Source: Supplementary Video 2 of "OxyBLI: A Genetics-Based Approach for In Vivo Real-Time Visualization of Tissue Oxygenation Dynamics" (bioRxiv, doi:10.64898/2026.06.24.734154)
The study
The authors use bioluminescence, which needs oxygen, to follow cellular oxygen levels in living rodents while the inhaled gas is changed.

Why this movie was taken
To compare a whole animal with a detached ear (auricle) under the same gas protocol. Both come from an Emx1-Venus-Akaluc mouse given the substrate AkaLumine-HCl. Grey level is bioluminescence from Akaluc-expressing cells; in this line these include the brain, distal limbs, kidneys and auricles. Left ("in vivo"): dorsal view of the anaesthetised, intubated mouse; the label gives the inspired oxygen fraction (FiO2). Right ("ex vivo"): close-up of the right auricle, cut off afterwards and placed on clay with gas blown on it; the label gives the blown oxygen fraction (FbO2). Baseline is 0.21, with 5-min steps at 1.0 or 0.1. The two recordings were made one after the other but play together; the right panel is blank in the last frame. About 1 frame per second; the clock runs from 0 to 35 min. No scale bar; heavily compressed.

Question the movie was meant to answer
Does the light signal change with the supplied oxygen, and how do the intact animal and the detached auricle compare?

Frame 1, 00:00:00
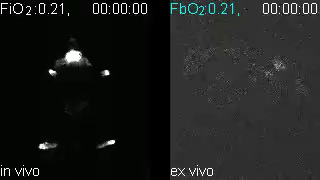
Akaluc-expressing cells act as oxygen sensors here: the luciferase uses ATP and O2 to oxidise AkaLumine, and each reaction emits light, so the signal can follow cellular oxygen while enzyme, substrate and ATP hold steady. In the intact mouse, oxygen reaches these cells through the lungs, haemoglobin and blood flow, and mitochondria consume it along the way. The detached auricle has no circulation; it keeps only the substrate already in its tissue, and oxygen must diffuse in from its surface. Switching the gas to 1.0 or 0.1 therefore tests whether oxygen limits the light, and how much of the response depends on breathing and perfusion.

At baseline 0.21, the living animal is supplying enough oxygen and substrate for strong emission from the brain and all four distal limbs. The dim patches flanking the brain are probably the auricles, and the faint mid-trunk glow is probably the kidneys, weakened by overlying tissue. These differences also reflect expression and depth, so they are not an oxygen map.

The excised auricle emits only weakly, with one small patch above the noise. Oxygen consumption within unperfused tissue, dwindling substrate or falling ATP could each explain this. The two panels may be scaled differently, so their brightness cannot be compared directly.

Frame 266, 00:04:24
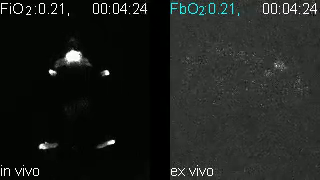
Both preparations stay close to their starting state over these four and a half minutes at 0.21 oxygen. In the living mouse, the brain, limbs and probable auricles keep emitting with only a slight decline, clearest in one hindlimb, which suggests that ventilation and blood flow are balancing mitochondrial oxygen use and that circulating AkaLumine is running down only slowly. The brain is displayed near saturation, so small drifts there would be hidden; the limbs and auricles are the better guides.

In the detached auricle, the one bright patch and its fainter neighbour stay in the same place, so they are real emission from Akaluc-expressing cells. Averaged over these minutes, the speckle also resolves into a faint ear outline and tip, so most of the tissue emits weakly. The bright patch loses about 15% of its light while its neighbour and the rest hold, which may be local AkaLumine slowly being used. The cells therefore still hold some substrate, ATP and oxygen without blood flow. Oxygen limitation remains possible, and a nearly steady baseline cannot test it, but a prompt change at a gas switch would be hard to blame on so slow a drift.

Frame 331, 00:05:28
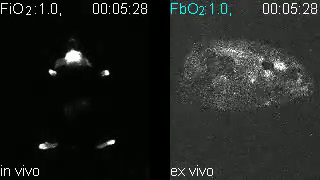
The detached auricle's cells were short of oxygen, and supplying more has switched their light on. At 12 s into 1.0 oxygen the tissue still looks as it did at baseline; emission rises from about 16 s, the outline emerges by 20 s, and by 28 s nearly the whole ear glows, with the original patches brightest. No new substrate can arrive without blood flow, so Akaluc and AkaLumine were already present; in other work, air injected into an unperfused luciferase tumour likewise restored its light [PMC3723249]. Higher surface oxygen probably diffuses deeper before mitochondria consume it; the thin tissue allows this within seconds, and gas exchange over the sample may add to the lag. Recovering ATP could contribute. Uneven brightness may reflect expression, substrate or thickness.

The living mouse has barely begun to respond: its brain glow is only slightly larger at 5:28, and the limbs and probable auricles are unchanged. The new gas must first wash through the lungs and travel in the blood. Because haemoglobin is normally almost saturated in air, extra inspired oxygen adds mainly dissolved oxygen, so any rise should be far smaller than the ear's.

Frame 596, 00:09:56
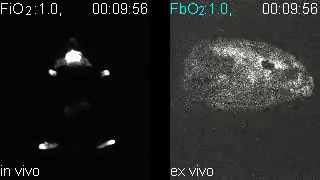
Both preparations respond to 1.0 oxygen, and in both the light peaks early and then partly relaxes. The living mouse's cells gain oxygen a little later than the ear's: the brain glow spreads from about 5:32, the forelimbs peak near 6:00 at roughly a fifth above baseline, the hindlimbs rise by about a tenth, and the probable kidney glow strengthens. By about 7:30 the brain has given back part of its gain, and the limbs sink more slowly; the hindlimbs rise again after 9:00. Dissolved oxygen therefore still reaches cells on top of saturated haemoglobin, and hyperoxic vasoconstriction, known in rats breathing pure oxygen [PMC8144325], probably trims delivery afterwards. The brain display is saturated, so its true rise is larger than its spread shows.

The detached auricle reaches its full glow by about 5:48, roughly tenfold above its air level. The middle and tip then hold, but the two leading patches lose about a fifth of their light, and the upper band and base dim as well. With no vessels to constrict, this points to local AkaLumine use or accumulating inhibitory product. One small dark spot beside the patches never lights up, so it is probably a hole or tissue without active Akaluc rather than merely hypoxic tissue.

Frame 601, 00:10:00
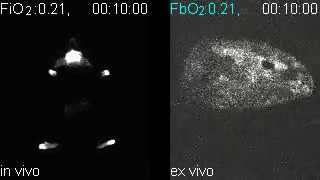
The detached auricle's cells have not yet responded to the return to 0.21 oxygen. The whole ear still glows to its tip in the same uneven pattern, and the differences from 9:56 are no larger than frame-to-frame noise. With the label having only just switched, the tissue is probably still using oxygen from the previous step, both dissolved in it and in the gas lying over its surface. The onset at 1.0 also took more than 8 s to show, so a short lag is expected here and says nothing yet about whether the effect is reversible.

A prompt fall after the switch would mean that oxygen limits the light, with excess oxygen lost outward to the air and consumed by mitochondria within seconds. Slow fading unrelated to the switch would instead suggest substrate or ATP running out.

The living mouse's brain and limbs remain at their raised high-oxygen level, as expected while its lungs and blood still hold the extra oxygen.

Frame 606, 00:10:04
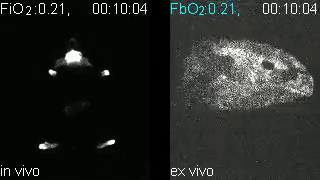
The detached auricle's cells brighten sharply in the first seconds after the label returns to 0.21. Mean emission over the ear rises by about 30% at 10:04, mostly in the middle and tip, while the patches beside the dark spot hardly change. This is far beyond the frame-to-frame variation of the preceding minute and runs opposite to what falling oxygen should do. Oxygen reaching the tissue has probably risen for a moment, for example through a surge of flow or pressure that pushes the remaining high-oxygen gas over the ear as the supply is switched; nothing in the movie reports the flow, so this is a guess. If so, the middle and tip were still oxygen-limited even at 1.0, whereas the patches were limited by something else or lie close to the display's ceiling.

The small dark spot keeps a sharp border against brighter tissue, which fits a hole or non-emitting tissue better than a diffusion-limited hypoxic zone, whose edge should be graded.

The living mouse does not share this brief rise and stays at its raised high-oxygen level.

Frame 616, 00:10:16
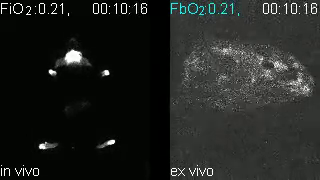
The detached auricle's cells are now losing oxygen, and their Akaluc emission falls with it. The brief brightening peaks at 10:08, about 40% above the high-oxygen level; the ear is clearly dimmer by 10:12 and patchy by 10:16, when about 60% of the peak light has gone in 8 s. A drop this abrupt, after minutes of strong light, fits oxygen limitation much better than coincidental loss of AkaLumine or ATP. In tissue this thin, excess oxygen can diffuse back out into the air within seconds, while mitochondria use the rest.

The middle and lower regions fade most, while the tip, the patches beside the dark spot and part of the upper band hold out. Those cells probably have more Akaluc or substrate, or lie in thinner tissue that air still supplies; light alone cannot separate these.

The living mouse's brain and limbs are still at their raised level 16 s after the switch, since blood and lung stores have yet to empty of the extra oxygen.

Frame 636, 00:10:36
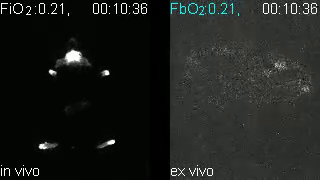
Both preparations are now losing the extra oxygen of the 1.0 step. In the detached auricle, cells settle toward the supply that air alone can sustain, so the effect is largely reversible. The upper band that had held out is mostly gone by 10:24. The tip fades more gradually to 10:36, and overall dimming slows, as expected when the oxygen gradient driving loss shrinks and mitochondrial use nears balance with diffusion from air. A faint ear outline remains, so the return is not yet complete.

The last clear emitters are the patch beside the dark spot and its weaker neighbour, the same cells that led at baseline, plus a remnant at the tip. This ranking points to more Akaluc or substrate, or better access to air, although slower oxygen loss could also keep them lit for now.

The living mouse follows: its enlarged brain glow shrinks from about 10:24 and is back near its first air level by 10:32, while the forelimbs only start to dim by then. The longer lag than the ear's probably reflects washout of lungs and blood.

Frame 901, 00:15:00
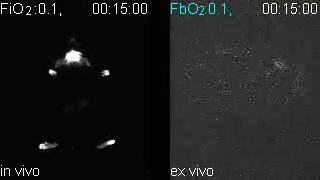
The detached auricle's cells finish returning to their air-limited state by about 11:20, then hold there. The faint ear outline and tip remnant fall back to their first air level, while the patch beside the dark spot keeps glowing through 15:00 but about a quarter weaker than late in the first air period. The 1.0 response is therefore reversible across most of the ear, with a lasting cost in the brightest cells, probably AkaLumine that they used. The tip's delayed fade suggests slower oxygen loss there, whereas the lasting patch still suggests more Akaluc or substrate, or better air access.

The living mouse overshoots downward. Its forelimbs sink about 12–15% below their first air level by about 11:00 and recover most of that by 13:00–14:00, while the probable kidney glow drops back from its raised level. A dip below baseline in unchanged air fits vessels still constricted by the hyperoxia after the dissolved oxygen has gone, relaxing over the next minutes. A slightly smaller brain glow may instead reflect falling substrate.

The label has only just switched to 0.1, so neither preparation's response can yet be judged.

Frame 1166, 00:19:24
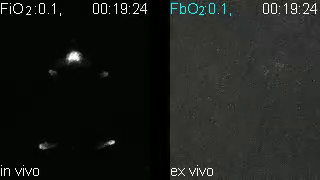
The living mouse can no longer keep oxygen in excess at its Akaluc-expressing cells. Brain and limb emission starts to fall about 30 s after the switch, the forelimbs have lost some 40% by 15:48, and the minimum comes near 17:00. Forelimbs then show about a quarter and hindlimbs about 40% of their air level, the probable auricles nearly vanish and the probable kidney glow is lost. At FiO2 0.1, haemoglobin is normally on the steep part of its saturation curve, so blood and lung stores delay the fall but cannot prevent it. Deoxygenated blood also absorbs more of Akaluc's red light, which may exaggerate the loss.

From about 17:12 the brain and hindlimbs regain about 20–30% of their minimum and the forelimbs somewhat less, but the auricles do not recover. A rise in both brain and limbs suggests a body-wide adjustment, such as better circulation or lower oxygen use, on top of cerebral vasodilation, which begins within about a minute of 10% oxygen in other work [PMC7615749].

The detached ear, lacking such stores, fades from about 15:12 and is near noise by 15:24, with only traces at the persistent patch. That patch's light in air therefore also depended on oxygen.

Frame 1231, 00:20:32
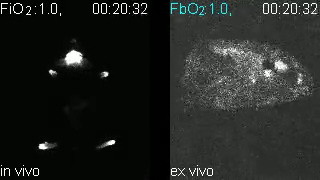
Both preparations recover when oxygen is restored, but the detached auricle's cells respond first. Its patches stay near noise through 20:08; by 20:20 they lead a faint ear outline, and by 20:32 nearly the whole ear glows. Akaluc, AkaLumine and the ability to supply ATP therefore survived five minutes at 0.1. In other luciferase systems, enzyme-bound intermediate builds up without oxygen and gives a flash on reoxygenation, so part of this early light could be overshoot. The dark spot stays unlit, again fitting a hole or non-emitting tissue.

The living mouse is still dim at 20:20, but by 20:32 the brain and hindlimbs already exceed their light in air before the hypoxia, the forelimbs are close behind, and the auricles are about halfway back. The extra delay probably reflects lung washout, haemoglobin reloading and circulation time, which direct diffusion bypasses. Once reoxygenated blood arrives, the rise takes only seconds, consistent with vessels dilated by the hypoxia delivering it fast. Less light absorption by reoxygenated blood may add to the rise. The probable kidney glow also reappears.

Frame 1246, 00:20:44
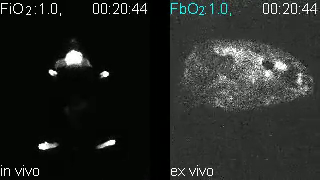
The living mouse's cells now overshoot: reoxygenated blood carries their light well above the level in air before the hypoxia. By 20:44 the hindlimbs are about 70% and the forelimbs about 40% brighter than then, the brain glow has spread by more than half, and the probable auricles, a faint haze at 20:32, pass their earlier level within 8–12 s. This exceeds the rise in the first 1.0 step, so vessels dilated during hypoxia are probably delivering high-oxygen blood at high flow; AkaLumine spared while the reaction was slow could add to it. The auricles trail the limbs by only a few seconds. Because the mouse is intubated, its ears probably stay in room air, so their loss and return suggest dependence on blood oxygen more than on diffusion through skin.

The detached auricle's cells are still brightening, but more slowly. The upper band and the tissue around the dark spot gain most, sharpening that spot's border, consistent with oxygen nearing a new diffusion–consumption balance. The leading patches stay bright with no clear decay, so a reoxygenation flash is not evident so far, although a small one could be hidden by noise or display saturation.

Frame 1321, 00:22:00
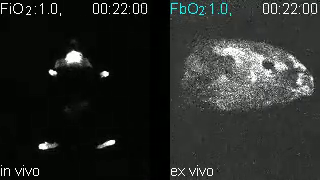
The detached auricle's cells now diverge instead of brightening together, so the supplied oxygen fraction alone no longer explains their light. The two patches beside the dark spot, first to respond, stay bright to about 20:56 and then lose about a tenth, while the upper band holds. The middle, lower margin, tip and upper margin keep brightening to 22:00 and pass the level they held in the first 1.0 step. Diffusion alone should settle within seconds in this tissue, so this slow gain needs another cause: better gas exchange as the surface dries or the ear shifts under the gas stream, or recovering ATP or Akaluc activity. The first is a guess that fits the regions best, since the middle and tip also brightened most during the brief rise at 10:04–10:08.

The patches also dimmed in the first 1.0 step, so their decline need not be a flash special to reoxygenation; local AkaLumine use or product inhibition could serve both times.

The living mouse's overshoot subsides. Brain glow peaks near 20:44–20:52 and the limbs near 21:00, then both decline, as expected when post-hypoxic hyperaemia wears off and hyperoxia constricts vessels again. The hindlimbs remain well above their earlier air level at 22:00.

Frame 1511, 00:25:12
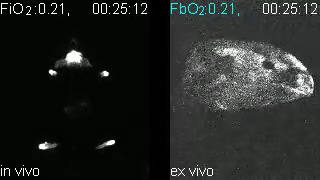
The detached auricle's cells spend most of this interval on a high-oxygen plateau, then begin losing oxygen again. The upper margin levels off by about 22:50, but the tip keeps brightening to 25:00, reaching about twice its level in the first 1.0 step, and a thin bright line sharpens inward from it. So slow a gain suggests improving gas access, as by drying or thinning under the gas stream, or recovering ATP or Akaluc activity; the line could be a fold or a vessel border. The two old patches hold almost level and blend in because their surroundings have caught up.

At 25:04–25:08, just after the label returns to 0.21, the ear brightens briefly by about a tenth, as it did after the first return. Such a rise fits a short surge of oxygen delivery at the switch. By 25:12 the base and middle have dimmed while the tip and margin stay bright.

The living mouse's limbs keep declining from their post-hypoxic peak, and the brain settles by about 22:00, yet the limbs end the step above their air level. Extra inspired oxygen therefore still raises cellular oxygen after the overshoot is spent.

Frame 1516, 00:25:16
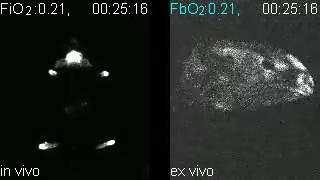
The detached auricle's cells are still losing oxygen, and within these four seconds the loss reaches the upper band that had held out at 25:12. That band loses about a third of its light and the middle nearly half, while the tip and its upper margin dim only slightly. The fall comes at about the same delay after the switch as in the first return to air, so mitochondrial use and outward diffusion again seem to clear the excess oxygen within seconds. The thin line running in from the tip largely fades too, so its light depends on oxygen, whether it marks a fold or a vessel border.

The patches beside the dark spot emerge again as their surroundings darken, although they too have lost about a tenth. Their cells therefore keep usable AkaLumine and Akaluc, so any local depletion is only partial.

The living mouse's brain, limbs and probable auricles do not visibly change; blood and lungs still hold the extra oxygen of the 1.0 step.

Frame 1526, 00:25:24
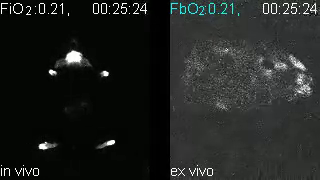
The detached auricle's cells have now lost most of the extra oxygen gained at 1.0, and only the strongest or slowest-losing regions still shine. By 25:20 the middle and the lower margin toward the tip fade and the upper band thins. By 25:24 that band is reduced to a small remnant, and the base and middle are a faint haze in which compression blurs the tissue's edge. Mitochondrial use and outward diffusion are probably nearing balance with supply from air.

The bright regions are losing oxygen as well. The two patches beside the dark spot, the small patch on the lower margin near the base, the tip and its upper margin each dim by about a fifth to a third within these eight seconds; they stand out because they started brighter and their surroundings fell further. The tip's outermost rim weakens first, which hints at fast outward loss from a thin edge, though the change is small.

In the living mouse, the brain glow begins to shrink by 25:24, while the limbs and probable auricles have not yet changed, again later than the ear.

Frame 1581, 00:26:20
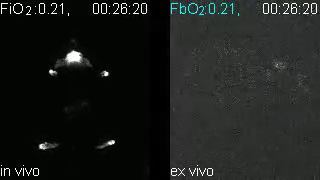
The detached auricle's cells have used or lost almost all the extra oxygen, returning to the weak emission that air supports. The upper margin and tip fade steeply to about 25:52, then slowly, and the small lower-margin patch near the base is lost over the same period. From about 25:36 the main patch beside the dark spot outshines the tip, and by 26:20 it is the only clear emitter, its weaker neighbour flickering near noise.

The old ranking has therefore returned, with the main patch close to its brightness in the previous air period, so severe AkaLumine depletion in those cells is unlikely. The tip's strength at 1.0 but not in air suggests ample Akaluc or substrate limited by oxygen, perhaps because its cells consume more.

The living mouse also gives up its extra oxygen. Brain glow falls by 25:40 and the limbs by about 26:00, each limb dropping by a quarter to a third and staying low to 26:20. The forelimbs settle below their level just before the hypoxia, as they dipped after the first 1.0 step, so vessels constricted during hyperoxia probably still restrict delivery in air.

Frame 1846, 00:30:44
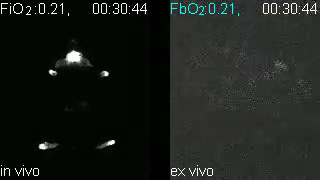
The living mouse's limbs recover while the gas stays at 0.21, and the detached auricle does not visibly change.

The mouse's forelimbs and hindlimbs brighten by about 10–20% between 26:20 and 29:00 and then hold, repeating the dip and recovery after the first 1.0 step. A rise in unchanged air fits limb vessels relaxing from hyperoxic constriction. The brain glow and probable auricles stay level but 10–20% below their first air period; this decline began before the hypoxia, so slowly falling AkaLumine is at least as likely as lasting damage.

The detached auricle's cells have settled at the weak emission air can support, probably with diffusion from the surface matching mitochondrial use. The patch beside the dark spot stays lit throughout, and its weaker neighbour, lost in the flicker at 26:20, is visible again by 27:04 and persists. The same two sites led at the first baseline, so their cells still hold usable Akaluc, AkaLumine and ATP after about half an hour without blood flow. They have not dimmed further since the second air period, which makes continuing depletion unlikely.

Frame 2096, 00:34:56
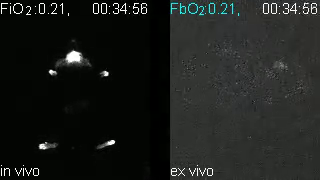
Neither preparation visibly changes through this final stretch at 0.21, so each remains at the steady state its own oxygen supply can sustain. In the living mouse, the brain, limbs, probable auricles and faint kidney glow hold their emission, consistent with breathing and perfusion still matching cellular oxygen use.

The detached auricle's patch beside the dark spot and its weaker neighbour both persist through the flicker. These cells therefore keep some ATP, Akaluc and AkaLumine after at least 35 minutes without blood flow, while the rest stays too near noise to reveal a slow decline.

Across the protocol, 0.1 oxygen dimmed and 1.0 oxygen brightened both preparations, but by very different amounts. The ear rose about tenfold at 1.0, so diffusion from air leaves its cells strongly oxygen-limited. The intact mouse's limbs rose by about a tenth to a fifth in the first 1.0 step, consistent with haemoglobin and blood flow already supplying them well. Only the mouse showed the slow dips below its air level after each 1.0 step, which points to vessels adjusting flow.

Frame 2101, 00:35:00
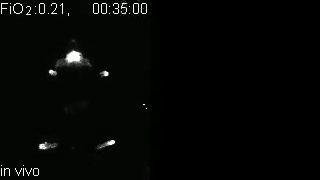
The living mouse stays at its air-breathing steady state in these last four seconds: its brain, all four limbs and probable auricles emit as before, and the faint probable kidney glow is still present. Ventilation and perfusion therefore still appear to match oxygen use, with enough AkaLumine and ATP to sustain the light.

The detached auricle's panel is blank, label included, because its recording has ended, so this says nothing about its cells. Its last usable evidence is the weak emission at 34:56, from tissue whose Akaluc could still work.

The comparison therefore stands as described, with one limit: the ear was recorded after the whole animal, so its substrate and metabolic state differed as well as its blood supply. Its repeated, reversible responses to gas still point to oxygen as the main control, but lost perfusion alone need not explain every difference from the mouse.

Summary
Akaluc light needs oxygen, AkaLumine and ATP, so it tracks cellular oxygen while the other inputs hold. Lungs, haemoglobin and blood flow supply the intact mouse; the detached auricle relies on diffusion through its surface.

In air (0–5 min), the mouse's brain, limbs and probable auricles emitted almost steadily, while the ear showed only weak patches. At 1.0 the ear lit up about tenfold by 5:48; the mouse rose from about 5:30, peaked near 6:00 and partly relaxed. Back in air, the ear brightened for a few seconds, then faded from 10:12 to 11:20, while the mouse's forelimbs dipped below baseline and recovered. At 0.1 (from 15:00), the ear was near noise by 15:24; the mouse reached its minimum near 17:00, then brain and limbs partly recovered together. When 1.0 followed at 20:00, the ear responded by 20:20, and by 20:44 the mouse overshot its earlier air level before subsiding. After the return to air at 25:00, the ear went back to its weak patches by 26:20, and the mouse's limbs dipped, recovered by about 29:00 and held. The ear's light mostly follows supplied oxygen; the perfused animal is buffered, with vascular adjustments probably layered on top.

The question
Yes, the signal changes with supplied oxygen in both preparations, in the same direction but with different size and shape. The ear rises strongly at 1.0 (compare 0:00 with 9:56), falls within seconds in air (25:16) and nearly disappears at 0.1. The mouse rises modestly at 1.0 (forelimbs by about a fifth), loses about 60–75% of its limb light at 0.1, and overshoots on reoxygenation, its hindlimbs reaching about 70% above their previous air level. The movie answers clearly for direction and reversibility, but only partly for size or cause: the brain display is saturated, the panels may be scaled differently, the recordings were sequential, and only one animal and one ear are shown. Lost perfusion is the likeliest reason for the difference, but is not isolated here.

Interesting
1. The mouse overshot at each 1.0 step, most after hypoxia, and its forelimbs dipped below their air level after each one; the ear showed no such dip. Slow changes in vessel tone would explain this, as hyperoxia constricts rat muscle vessels [PMC8144325] and brain capillaries in slices [PMC9580167]. The pattern is firm, the cause likely but unmeasured. Record regional blood flow alongside the light, and repeat with vascular tone blocked.

2. The probable auricles nearly vanished during 0.1, although their skin probably remained in room air, and did not share the partial recovery of brain and limbs. Their cells may depend mainly on blood oxygen; reduced skin flow or absorption by deoxygenated blood could contribute. Confidence is moderate. Blow oxygen on one attached ear during hypoxia, while monitoring its blood flow and haemoglobin saturation.

3. The detached ear brightened for seconds after each switch from 1.0 to air (about 40% at 10:08, a tenth at 25:08), and in the second 1.0 step its tip reached twice its earlier level while the old patches did not. Both changes are clear; a surge or improvement in gas delivery is a guess, with recovering ATP or Akaluc as alternatives. Record gas flow and surface oxygen at the ear, repeat the two 1.0 steps without hypoxia between them, and use Venus to map expression.

